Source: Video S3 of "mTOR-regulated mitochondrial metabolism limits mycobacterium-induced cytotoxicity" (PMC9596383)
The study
The authors infect zebrafish larvae and human THP-1 macrophages with Mycobacterium marinum (Mm), a close relative of the tuberculosis bacterium, and test how mTOR, a regulator of metabolism, affects the infected macrophages.

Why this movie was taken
To follow mitochondrial state and plasma membrane integrity together in single living cells. THP-1 macrophages treated with the mTOR inhibitor torin1 were infected with Mm expressing blue fluorescent protein (blue) at a multiplicity of infection of 3. They were labelled with TMRE (gold), which reports mitochondrial membrane potential, and MitoTracker Deep Red (magenta), a mitochondrial dye less sensitive to changes in potential; overlap of the two can look pinkish. Sytox Green (green), a nucleic acid dye that cannot cross an intact cell membrane, was in the medium. Single-panel confocal time-lapse, begun about 32 h after infection; the clock runs from 0:00:00 to 8:00:00 (h:min:s). Scale bar 10 µm. Frame interval not stated.

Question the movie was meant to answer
In torin1-treated macrophages with and without bacteria, do the mitochondrial dye signals and Sytox Green labelling change over time, and how are any changes related in time?

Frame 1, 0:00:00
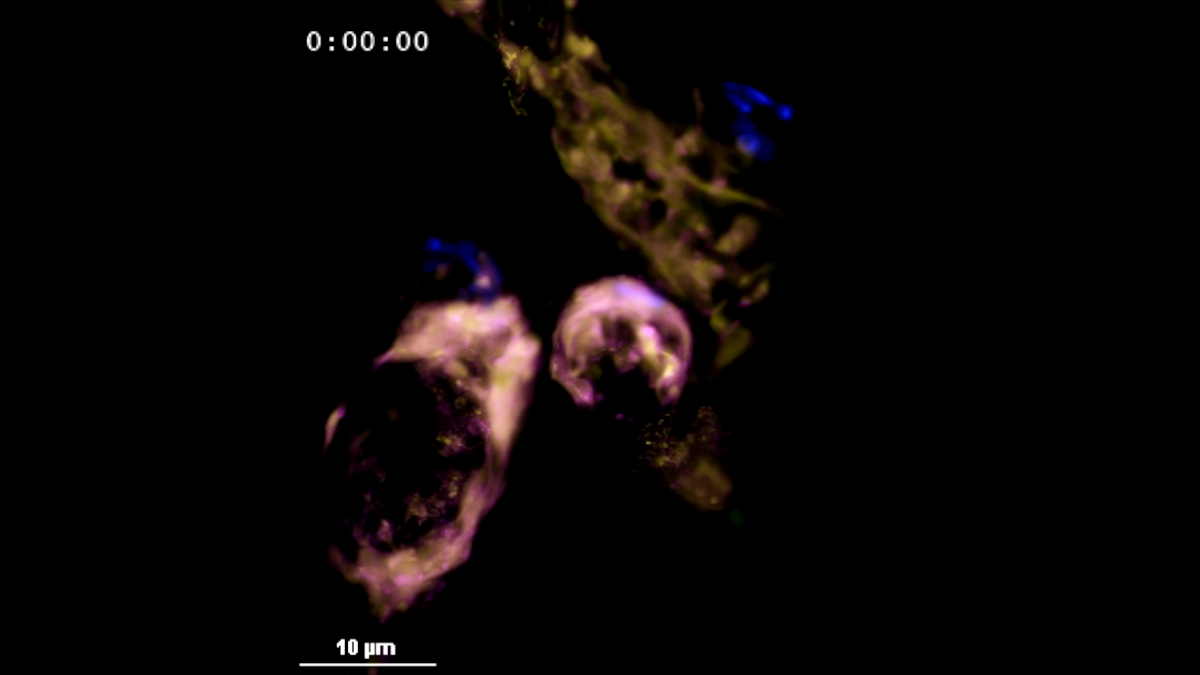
These THP-1 macrophages still hold charged mitochondria behind intact plasma membranes, about 32 h after infection and with mTOR inhibited by torin1. Respiration normally pumps protons out across the inner mitochondrial membrane, and the resulting voltage, negative inside, drives ATP synthesis and draws in TMRE. All the larger cells hold TMRE, and no nucleus is labelled by Sytox Green, apart from a faint speck beside the small, dim cell fragment or cell edge at the lower side of the group.

The cells differ in dye balance. The elongated and the rounded macrophage carry strong TMRE and MitoTracker together, packed around dark regions that are probably nuclei or vacuoles. The large spread cell is weighted toward TMRE, which could reflect dye loading as much as physiology.

Mm overlaps the rim of the rounded cell, so that cell is probably infected. Other bacteria sit against the elongated cell and at the edge of the spread one; without a membrane marker, I cannot say whether they are inside.

mTOR supports metabolic capacity, including mitochondrial gene expression and glycolysis, so inhibiting it may leave infected cells less able to sustain this voltage. The test is whether TMRE loss precedes, accompanies or follows Sytox entry, and whether this happens only in cells with bacteria.

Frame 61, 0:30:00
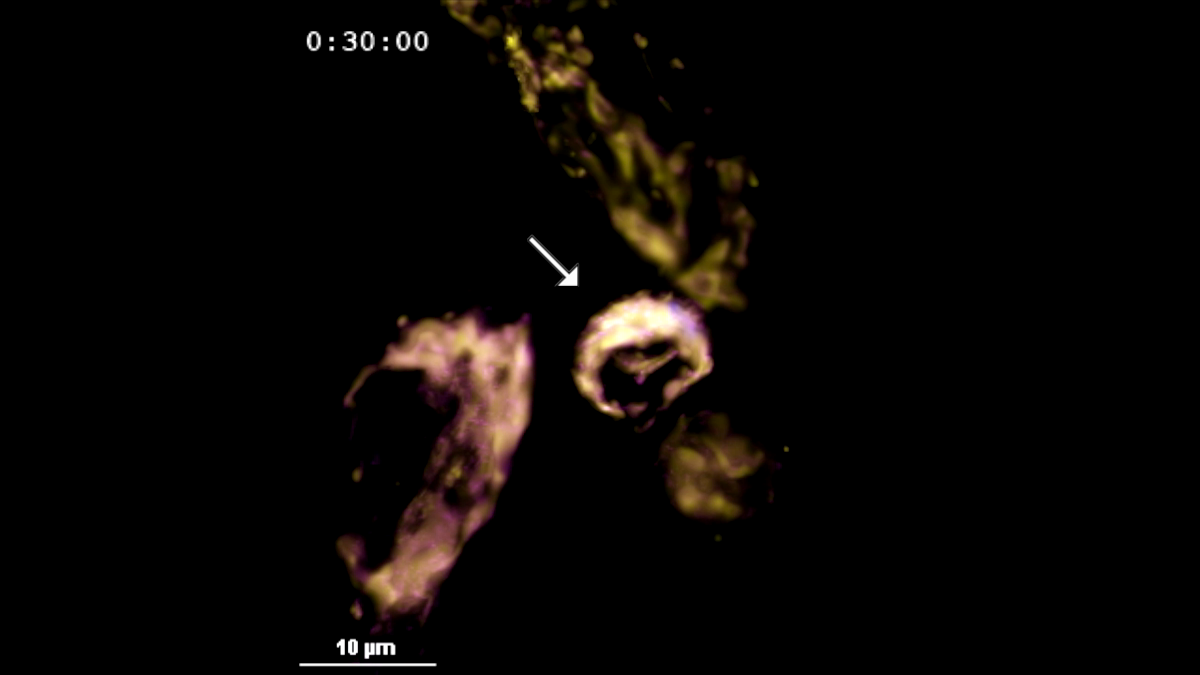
All the macrophages are still holding mitochondrial voltage, and no nucleus has taken up Sytox Green, so neither mitochondrial collapse nor membrane rupture has begun in the first half hour. In the rounded, arrow-marked cell, TMRE gradually gains on MitoTracker, rising by about a fifth as its mitochondria gather into a bright crescent around the dark region. This could mean a rise in membrane potential, but denser packing, continued TMRE loading or MitoTracker bleaching would look similar; the elongated cell shifts the same way, so I would not call it hyperpolarization.

The Mm signal moves with the rounded cell's rim and flickers in and out of focus, which strengthens the case that this cell is infected. The bacteria beside the other two cells leave their places by 0:01:30; a clump then lies near the spread cell's tip and one is out in open medium at 0:03. They were therefore probably loose and extracellular, though unseen bacteria in those cells are not excluded.

The spread cell's mitochondria rearrange into thinner strands and separate pieces while keeping TMRE. The dim "fragment" now looks like a small TMRE-positive cell, correcting my first note.

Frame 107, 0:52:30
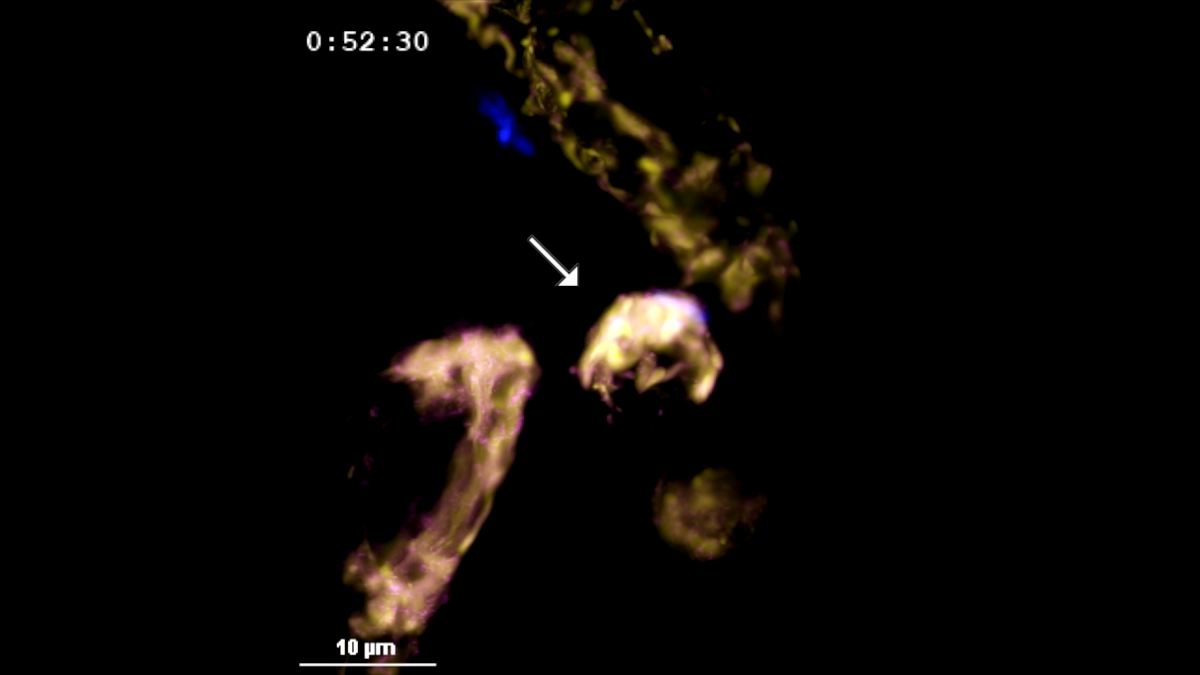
The infected, arrow-marked macrophage is rearranging its mitochondria without losing their charge. From about 0:37 the ring around its dark region opens on the side away from Mm, and by 0:52:30 the mitochondria form a dense, TMRE-bright cap on the bacterial side. Both dyes largely leave the opened side together, which fits mitochondria moving or the cell reshaping or tilting. Depolarization in place should have left MitoTracker behind, and only a few small MitoTracker-weighted specks remain there. Microtubule-based transport is a probable driver. Whether Mm attracts the mitochondria is a guess.

Mm stays at this cell's rim but extends past the mitochondria at 0:48, so it could lie in peripheral cytoplasm or on the surface. A Mm clump newly in view lies beside the spread cell, not clearly inside it.

The elongated cell narrows and also shifts toward TMRE, favouring a shared dye effect over hyperpolarization specific to the infected cell. No nucleus takes up Sytox Green, so membranes still appear intact.

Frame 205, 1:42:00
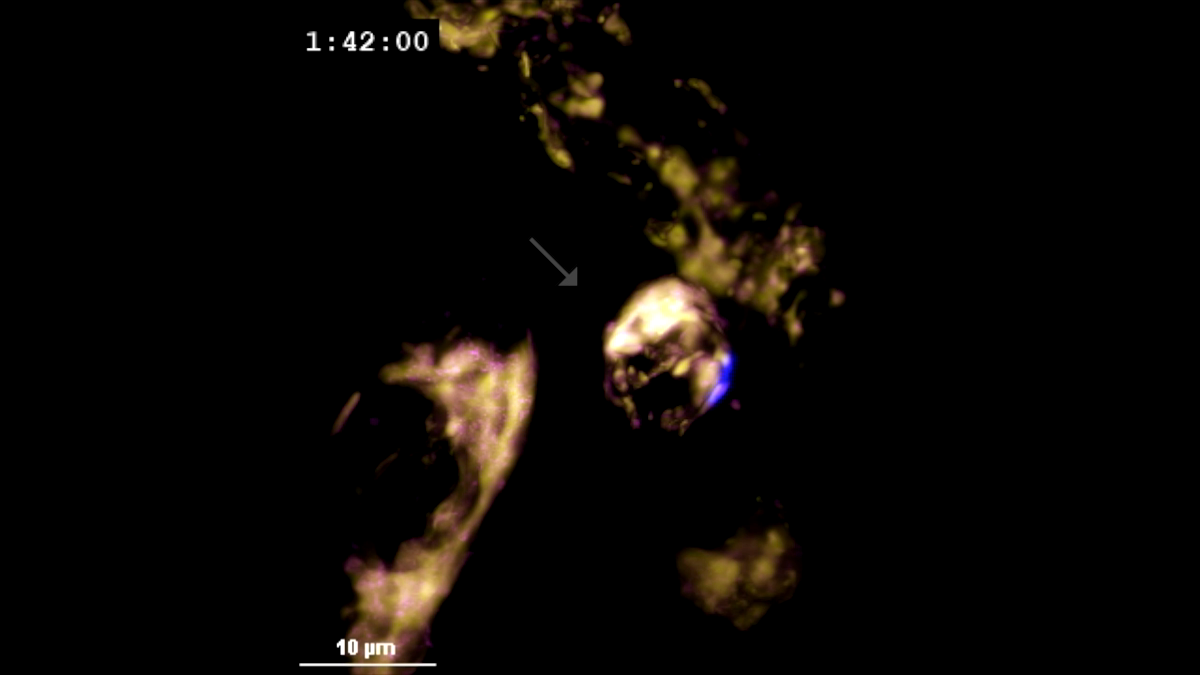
The infected, rounded macrophage spreads its mitochondria back around the dark region while they keep their charge. The cap persists until about 1:18. From 1:25 small, still TMRE-positive mitochondria reappear on the opened side, and by 1:42 they form a thin, broken ring. Such reversal supports my reading that the earlier opening was transport, reshaping or tilting rather than depolarization.

Mm slides along the same rim, away from the densest mitochondria, which weakens my guess that it attracts them. Its steady travel with the cell edge fits a bacterium in peripheral cytoplasm or a phagosome, though surface attachment remains possible. The dye balance of the cap is essentially unchanged since 0:54, giving no sign of a falling potential; TMRE there is near display saturation, so a modest fall could be hidden.

The spread cell's mitochondria separate into clumps and short pieces yet hold TMRE, so its network is reorganizing, perhaps by fission, without losing voltage. The Mm clump near it shifts by micrometres between frames and is seen far away beside the elongated cell by 0:58:30, so it was probably drifting in the medium. No nucleus takes up Sytox Green, so no membrane has visibly failed.

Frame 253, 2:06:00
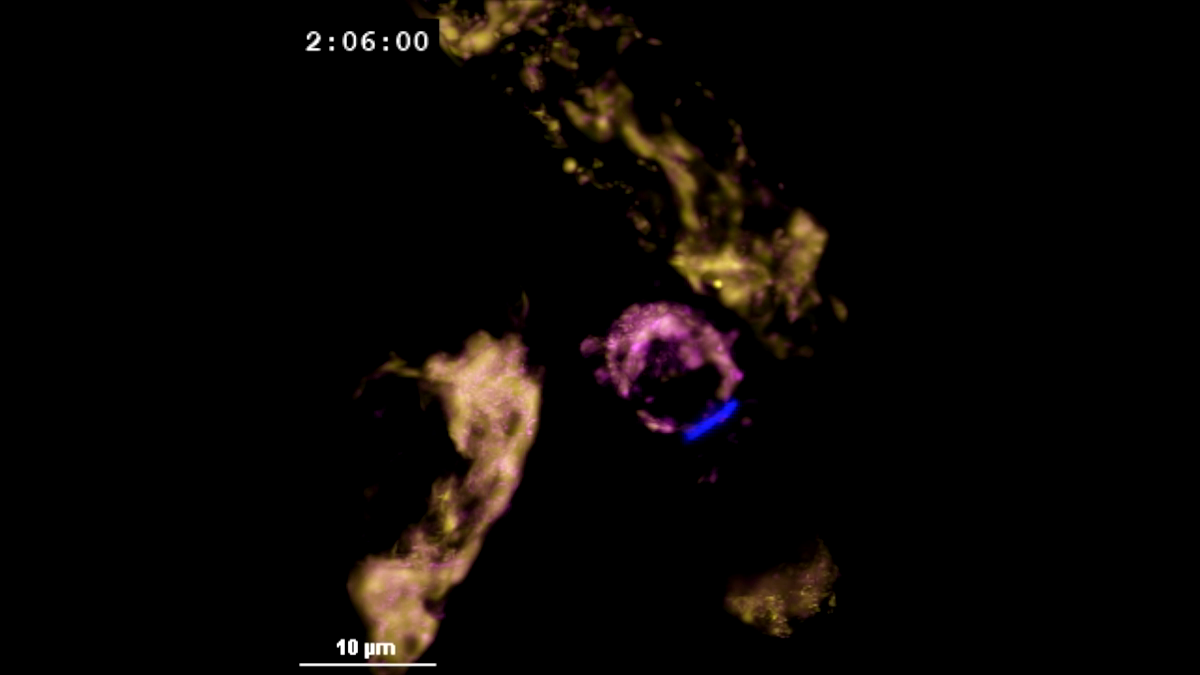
The infected, arrow-marked macrophage is now losing its mitochondrial membrane potential while its plasma membrane still excludes Sytox Green. Its mitochondria keep strong TMRE to about 1:54, break into clumps with patchy TMRE loss by 1:57, and hold about half their TMRE at 2:01:30 and about a third by 2:06. Unlike the earlier opening of the ring, this is depolarization in place, because MitoTracker falls only by about a quarter and stays in a granular ring around the dark region. Pinkish patches at 2:06 show that some TMRE remains.

The neighbouring cells, with no bacteria visible in them, keep TMRE, which argues against bleaching or a general torin1 effect at this moment. Collapse across the cell within about ten minutes suggests a shared trigger, perhaps failing respiration or a permeability transition that lets protons leak back across the inner membrane. A falling plasma membrane potential could also release some TMRE.

Mm remains a rod at the rim, now outside the mitochondrial ring. Small MitoTracker-positive bulges at the cell edge may be early blebs. Whether rupture follows is still open.

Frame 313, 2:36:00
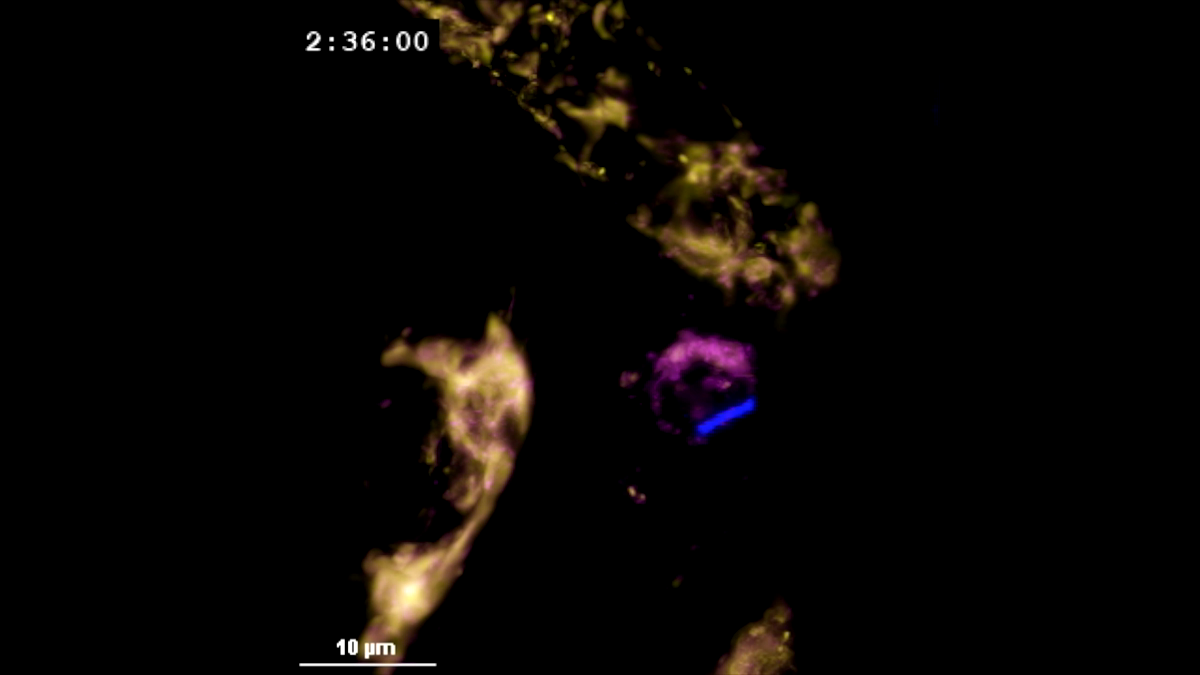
The infected, arrow-marked macrophage does not recover its mitochondrial potential, yet its plasma membrane still holds about 35 minutes after the collapse. The pinkish TMRE remnants fade gradually, from about a third to under a tenth of the level before collapse, leaving a mainly MitoTracker-labelled cap and a faint ring, while no Sytox Green enters the nucleus. Depolarization is therefore sustained, and membrane rupture is not an immediate consequence. If respiration has failed, ATP would have to come from glycolysis, which torin1 probably limits; ATP synthase running in reverse could drain it further.

The mitochondrial ring contracts from roughly 10 to 7.5 µm across, with Mm still at its rim. From 2:12 the edge bulges lie as separate small bodies outside the shrinking ring, one trailing a thin thread at 2:18, and some keep a little TMRE. They are probably mitochondria left in peripheral cytoplasm or blebs as the cell body draws in. MitoTracker falls by more than a third, so it is probably leaking out, with some bleaching or defocus.

The neighbours keep TMRE. The spread cell's mitochondria look finely granular at 2:25:30 but clumped and strand-like again by 2:30, still charged. Large Mm clumps pass outside its edge without visible effect.

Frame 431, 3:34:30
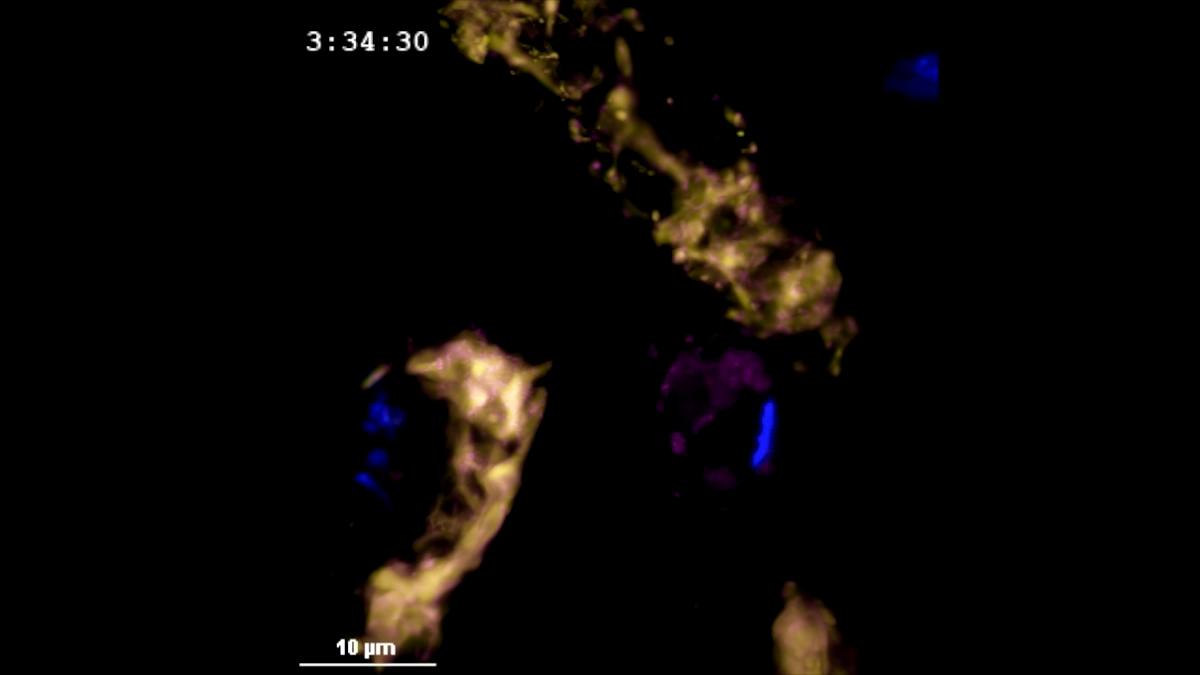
The infected macrophage stays depolarized and keeps losing MitoTracker, yet it still excludes Sytox Green about 90 minutes after the TMRE collapse. Its MitoTracker signal falls by roughly half again, most clearly between 2:48 and 3:12, as the dense cap becomes a faint, patchy shell. The neighbours keep both dyes under the same illumination, the elongated cell losing less than a tenth of its MitoTracker, which makes bleaching alone unlikely. Mitochondria without voltage probably release the less tightly bound MitoTracker, and matrix swelling or damage could thin the signal further, as could spreading out of focus.

The shell also widens again, from about 7.5 µm to 8 by 10 µm, so the earlier contraction was not the start of steady shrinkage. Failing ion pumps could let the cell swell, but flattening would look similar. Mm swings round with the rim and stays attached to or inside it.

The neighbours rearrange their mitochondria but stay charged. Mm overlaps the elongated cell's mitochondria-free hollow at 3:34:30, but a loose clump was moving through the medium beside that cell from 3:30 to 3:33, so this is more likely a passing clump in front of or behind the cell than an infection.

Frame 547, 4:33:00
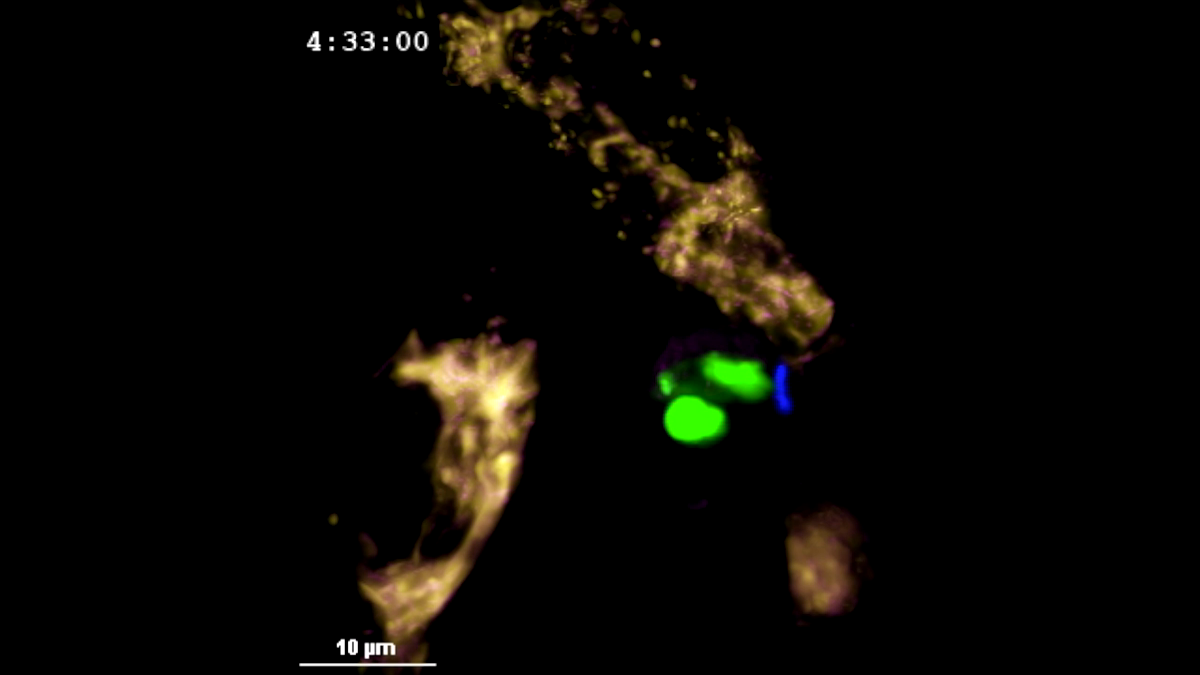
The infected macrophage's plasma membrane has now failed. Its nucleus excludes Sytox Green through 4:24 and is first labelled at 4:25:30, about two hours and 24 minutes after TMRE fell to half. Loss of mitochondrial potential therefore preceded rupture, with a long delay and then a breach within a minute or two. Prolonged energy failure probably stopped ion pumping until swelling or pore formation opened the membrane, making this a lytic death, though the exact route is not shown. In M. tuberculosis-infected THP-1 cells dying by pyroptosis, TMRE stays stable until the inflammasome assembles and then drops quickly (PMC7210277); such a long depolarized phase is not what that predicts.

Sytox first shows one round body and a fainter patch, then brightens to 4:33 into two compact bodies and a small patch with faint signal between, probably a lobed or fragmented nucleus. MitoTracker had already dwindled to a faint arc by 4:24, so its loss began before visible rupture. Mm remains beside the corpse and could now be exposed to the medium.

The neighbours keep TMRE and exclude Sytox while rearranging their mitochondria. The Mm in the elongated cell's hollow is gone by 3:36, and another clump crosses that hollow at 4:28:30 alone, so both were probably passing in the medium. A Sytox-labelled clump about 5 µm wide, carrying BFP, passes the spread cell at 3:51, probably debris with bacteria from another dead cell.

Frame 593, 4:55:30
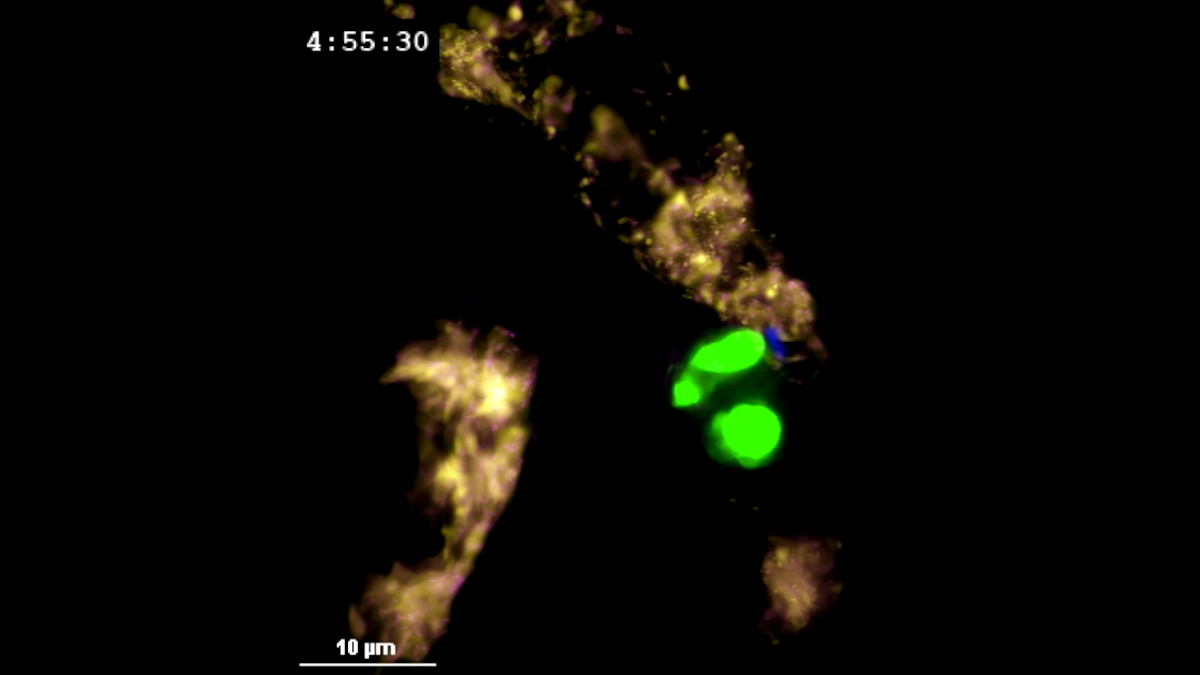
The ruptured macrophage is now a permeable corpse, and Sytox Green keeps loading its DNA. The small patch seen at 4:33 becomes a third compact body by about 4:37, joined to one of the larger two by fainter signal. The bodies shift relative to each other, touching around 4:48 and apart again by 4:55:30. This supports a lobed or fragmented nucleus held loosely in the corpse. Faint Sytox signal begins to spread around the bodies, probably cytoplasmic RNA or a little leaked DNA, but the remains stay together. The last MitoTracker trace is nearly gone by 4:55:30, as expected when dead mitochondria keep losing dye.

The corpse is also looser than the living cell was: Mm on its rim now jumps about 1.4 µm between time points, against about 0.4 µm before rupture, which suggests that the cell has lost much of its grip on the substrate. From 4:48 the corpse and its Mm lie against the tip of the spread cell, which has thin mitochondrial strands around the bacterium. That cell may be touching or probing the corpse, perhaps a first step toward engulfing it and acquiring the bacterium, but overlap in depth could look the same and no uptake is visible.

All the neighbours keep TMRE and exclude Sytox half an hour after the rupture, so the death has not visibly spread.

